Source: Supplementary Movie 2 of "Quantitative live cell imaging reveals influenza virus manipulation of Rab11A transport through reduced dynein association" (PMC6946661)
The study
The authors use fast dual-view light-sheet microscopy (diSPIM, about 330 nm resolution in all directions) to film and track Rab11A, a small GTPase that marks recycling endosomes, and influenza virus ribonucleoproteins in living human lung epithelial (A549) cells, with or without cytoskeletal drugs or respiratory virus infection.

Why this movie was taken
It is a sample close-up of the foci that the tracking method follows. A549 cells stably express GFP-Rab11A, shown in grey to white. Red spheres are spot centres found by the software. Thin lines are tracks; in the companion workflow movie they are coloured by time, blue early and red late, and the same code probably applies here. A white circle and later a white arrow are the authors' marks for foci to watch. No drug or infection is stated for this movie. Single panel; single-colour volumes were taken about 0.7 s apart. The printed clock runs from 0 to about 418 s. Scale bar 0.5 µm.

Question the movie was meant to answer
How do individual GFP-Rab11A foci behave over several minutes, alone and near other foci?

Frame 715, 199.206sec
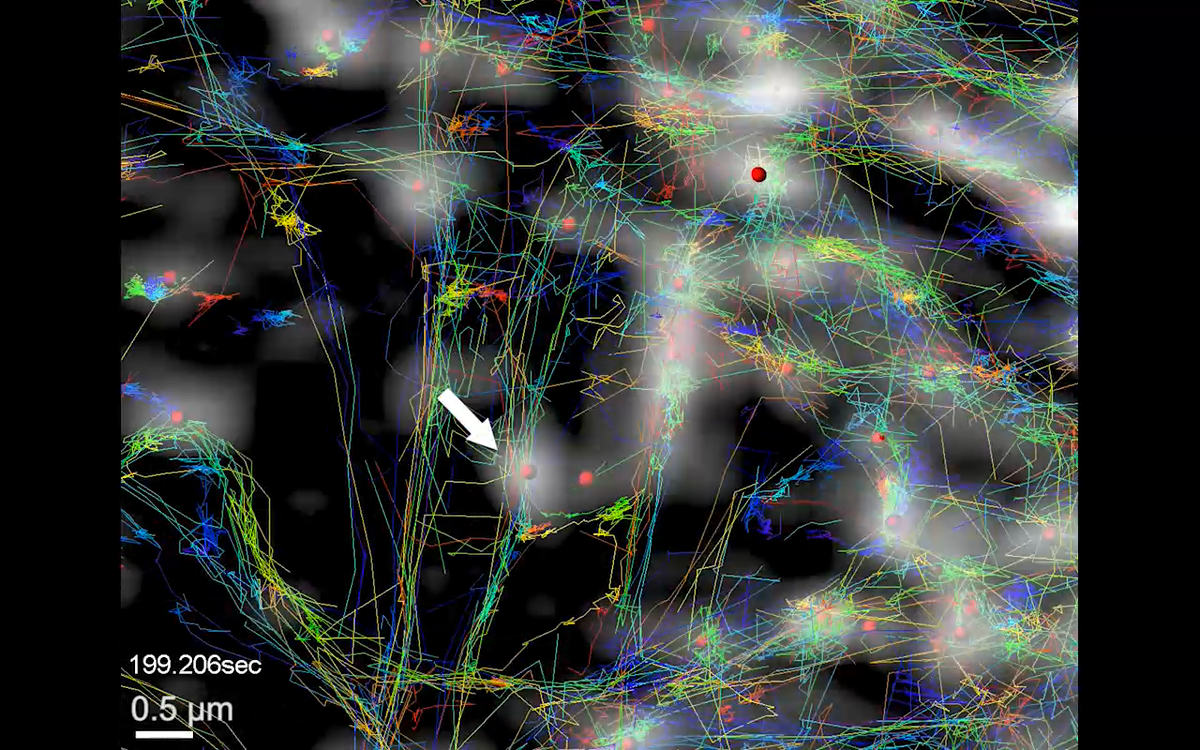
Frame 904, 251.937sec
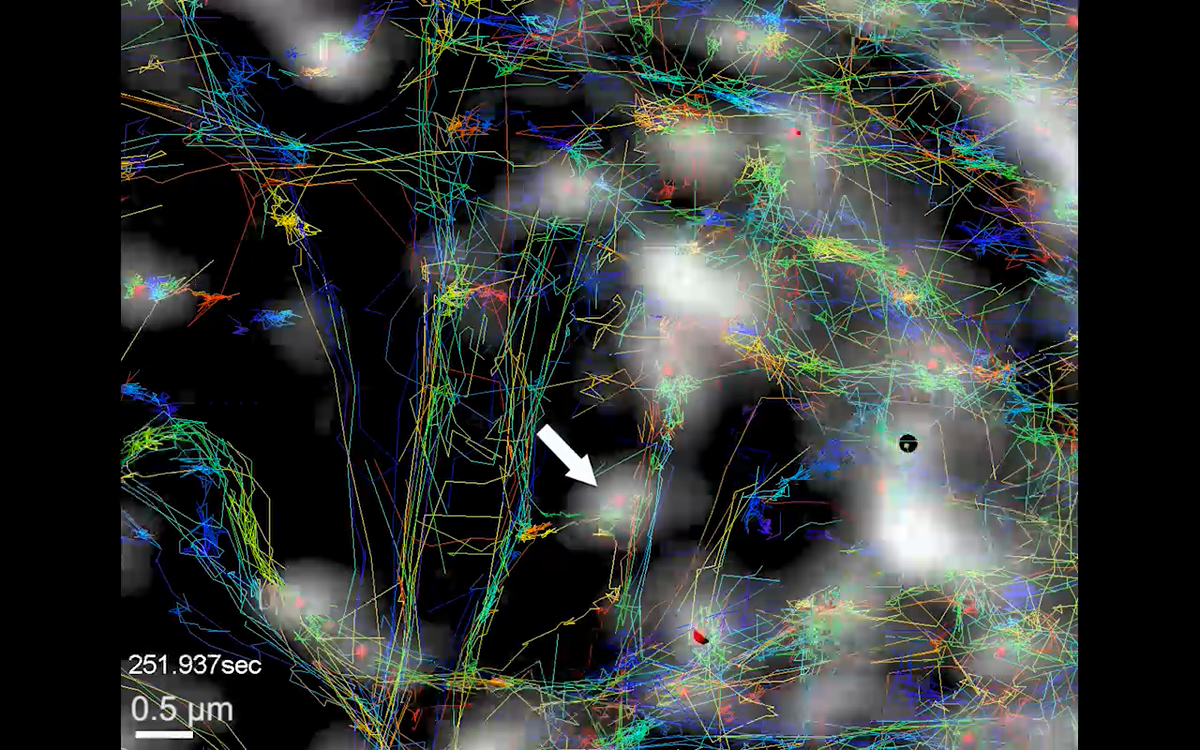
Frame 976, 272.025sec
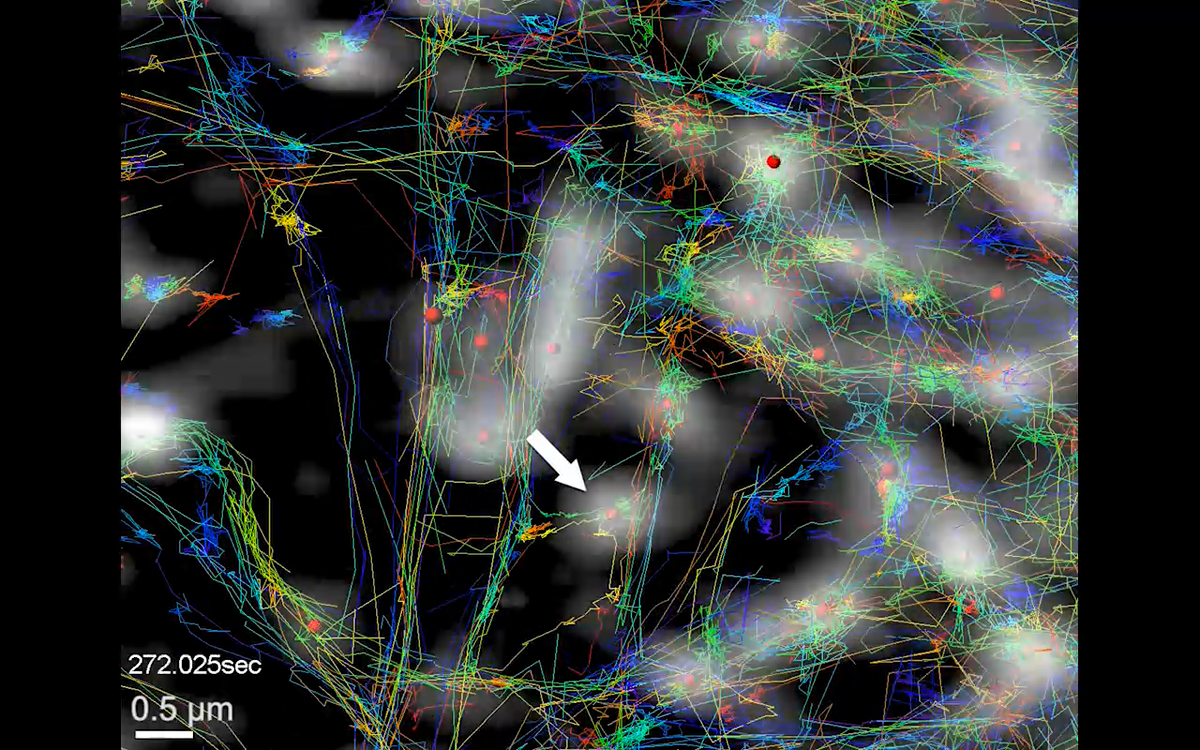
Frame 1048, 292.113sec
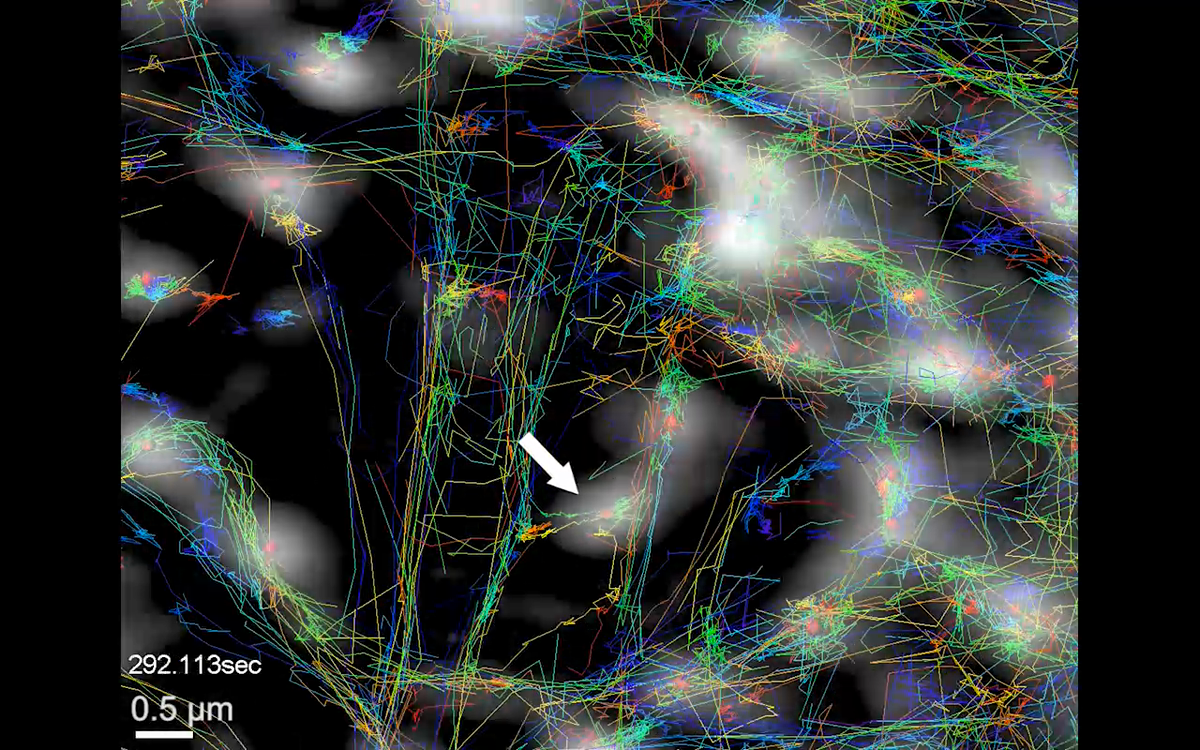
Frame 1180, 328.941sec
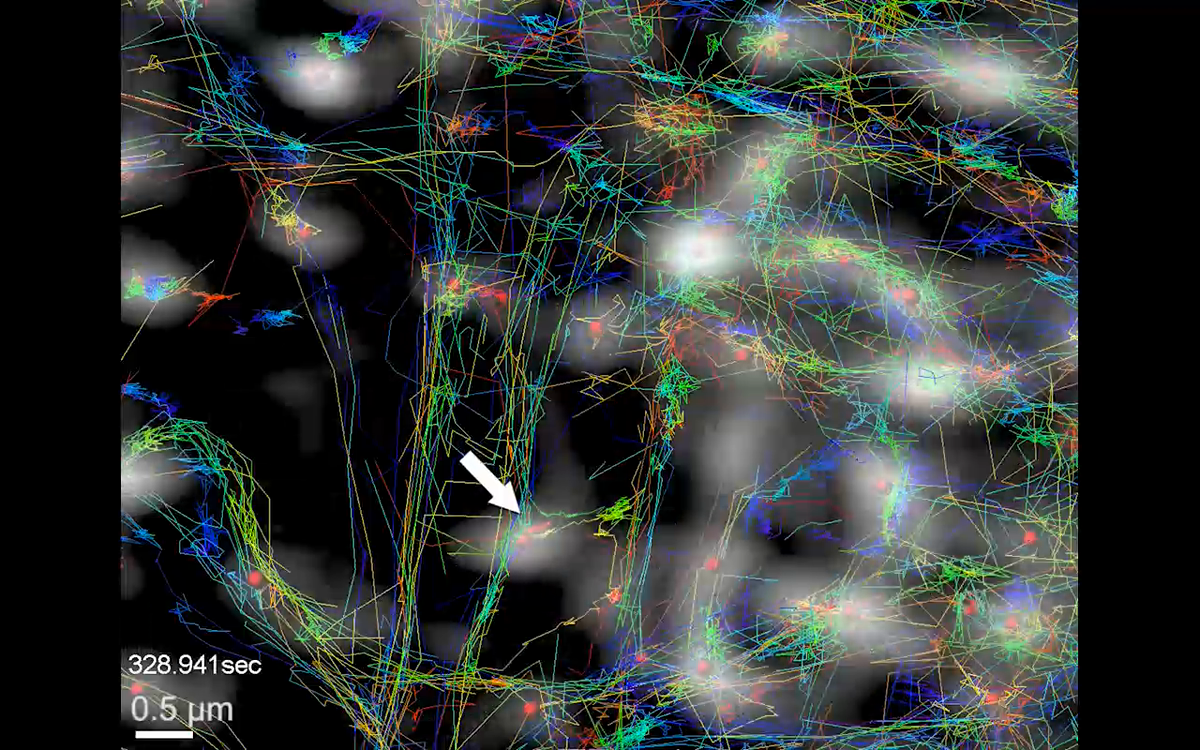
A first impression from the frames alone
Slow round trip of one Rab11A focus through the same narrow corridor between two bundles. Frames: after a 0.5 µm/s run, the focus creeps about 0.7 µm across the gap (about 204-231 s). It is held for over a minute, then creeps back (about 310-329 s) to nearly the place it left, at about 0.03 µm/s each way. The drawn outbound and return tracks lie almost on top of each other, with a tangle at each end. Knowledge: processive microtubule motors are far faster, and Rab11A can recruit myosin V. Inference: a persistent cross-link such as an actin filament, a stretched tether or another organelle may join the two holding sites. A reversible path is harder to explain by free diffusion than one slow crossing would be.

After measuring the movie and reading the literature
Endosome's slow round trip includes apparent merging and splitting
In one event, a glowing recycling endosome creeps about half a micrometre across a gap and a bright spot creeps back a minute later, but extra signal joins just before the return and the elongated spot then separates in two, so it cannot be shown that the same object made both trips.

The tests that would decide this could not be run: 3D coordinates, labelled actin, microtubules or ER, and a second event. What follows is one outbound and one return crossing in one corridor; a round trip by one object is established in 0 of 1.

The arrowed Rab11A focus leaves its bundle and crosses a dark gap of about 0.6 µm between 203 and 232 s, averaging 0.018 µm/s. It does not glide: it creeps, sits almost still for about ten seconds, then moves at about 0.04 µm/s, and only 53% of single steps go forward. The grey signal shifts with the software's spot, so the crossing is not just a drawn line. It is then held on the far side for about 64 s.

The return is less clear. From 298 to 306 s the detected centre drops, then the linker jumps towards a long signal passing along the right-hand bundle. When one bright spot is seen again, the summed corridor signal is about 1.5 times the earlier value (528k to 781-854k), though passing traffic can also raise it briefly. This brighter spot moves left 0.30 µm in 10 s, then shifts 0.15 µm in one time point. Two time points later it is an elongated signal with two centres. The right-hand one leaves downward and the signal falls to 460k. The spot left behind may be the original, another, or a mixture; at ~330 nm, fusion and overlap look alike.

The two paths differ by up to 0.13 µm, within resolution. A neighbour drifts about as much in the same direction, so this gap neither proves nor excludes a shared track. Other neighbours wander up to 0.28 µm in y, but no usable one shows the 0.6 µm x excursion.

Jitter during the hold predicts 0.06-0.15 µm, against 0.44-0.57 µm observed. That favours pulling or moving tracks over passive confinement, but sign-flip tests are marginal (p 0.03-0.04) and chosen after the event. Mechanism is untested.

The authors already describe this vesicle as alternating rapid and stalled motion at a cytoskeletal junction, with fission and fusion during the stall, and say their tracker breaks tracks there. Fig. 2 shows a different merge, turn-back and split. Dynamic tethering by myosin Vb and confined, motor-engaged pauses are known kinds of behaviour. Movies 1, 3 and 5 are too coarse to test repetition.

Conclusion: a real slow outbound crossing and a leftward return of signal, n = 1. All that is left as new is a measured detail of a described event; the single-object round trip and the persistent cross-link remain unproven.

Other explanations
(1) Persistent cross-link or tether joining two holding sites (first reader): ~10%. For: same corridor within resolution, similar end points; the 0.13 µm path gap may be drift, so it does not exclude one path. Against: one pass each way, return object altered or ambiguous, nothing labelled.
(2) Identity swap or shape change, the return being partly a centroid shift of an elongated or overlapping pair: ~20%. For: detected centre jumps at 298-306 s, ~1.5-fold signal, 0.15 µm step just before two centres appear. Against: one bright spot shifts left 0.30 µm over 10 s before two centres appear.
(3) Free or confined diffusion: ~7%. For: marginal p values, nearly even outbound step directions, reversal. Against: hold-state MSD too small.
(4) Drift, camera or display artefact for the whole crossing: ~3%. For: neighbours wander up to ~0.28 µm in y. Against: no usable neighbour moves 80 px in x, and the motion is not shared. 
(5) Lateral movement of the bundle itself is included in the main explanation; not separable without a tubulin label.

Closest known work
Nearest: PMC6946661 (source; text passages, captions, Figs 1 and 2 opened): same focus and junction, stalling with fusion/fission. Left as new: only the measured slow outbound crossing and the return of signal, n = 1.
PMC2533098 (passages opened): myosin-Vb as a dynamic tether of peripheral endosomes; 0-0.15 µm/s binned as stationary and actin-based; fission under dynein pull in its model. HeLa cells; no out-and-back crossing in the passages read.
PMC12937800 (passages opened): pauses confined, sometimes strip-like, motor-engaged; Rab6A and Rab5, not Rab11A.
PMC9035719 (passages opened): 3D endocytic cargo tracking, microtubule-driven motion and actin constraint; not this event.
Abstract openings only: PMC10662051 (reversals with opposing motors in vitro), PMC13015778 (cargo moving with microtubules), PMC5461480 (myosin Va at actin intersections in vitro).

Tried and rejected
Automated grey centroid for the return was captured by the white arrow; the arrow was masked for intensity, and return positions were read by eye. The red-spot linker failed after 305 s, so its fits there were discarded. Hue matching in the corridor was sparse; the overlay in a check was used. Drift control was weak: two of five windows failed and the others wander, as reported. Using the 0.13 µm path gap as evidence against one shared path was dropped because a neighbour drifts as much. The run speed of ~0.5 µm/s before the crossing, given by the first reader, was not remeasured. Movies 1, 3 and 5 were unsuitable. Eight literature searches gave no slow out-and-back crossing by one recycling endosome, but they match only titles and abstracts of open papers.

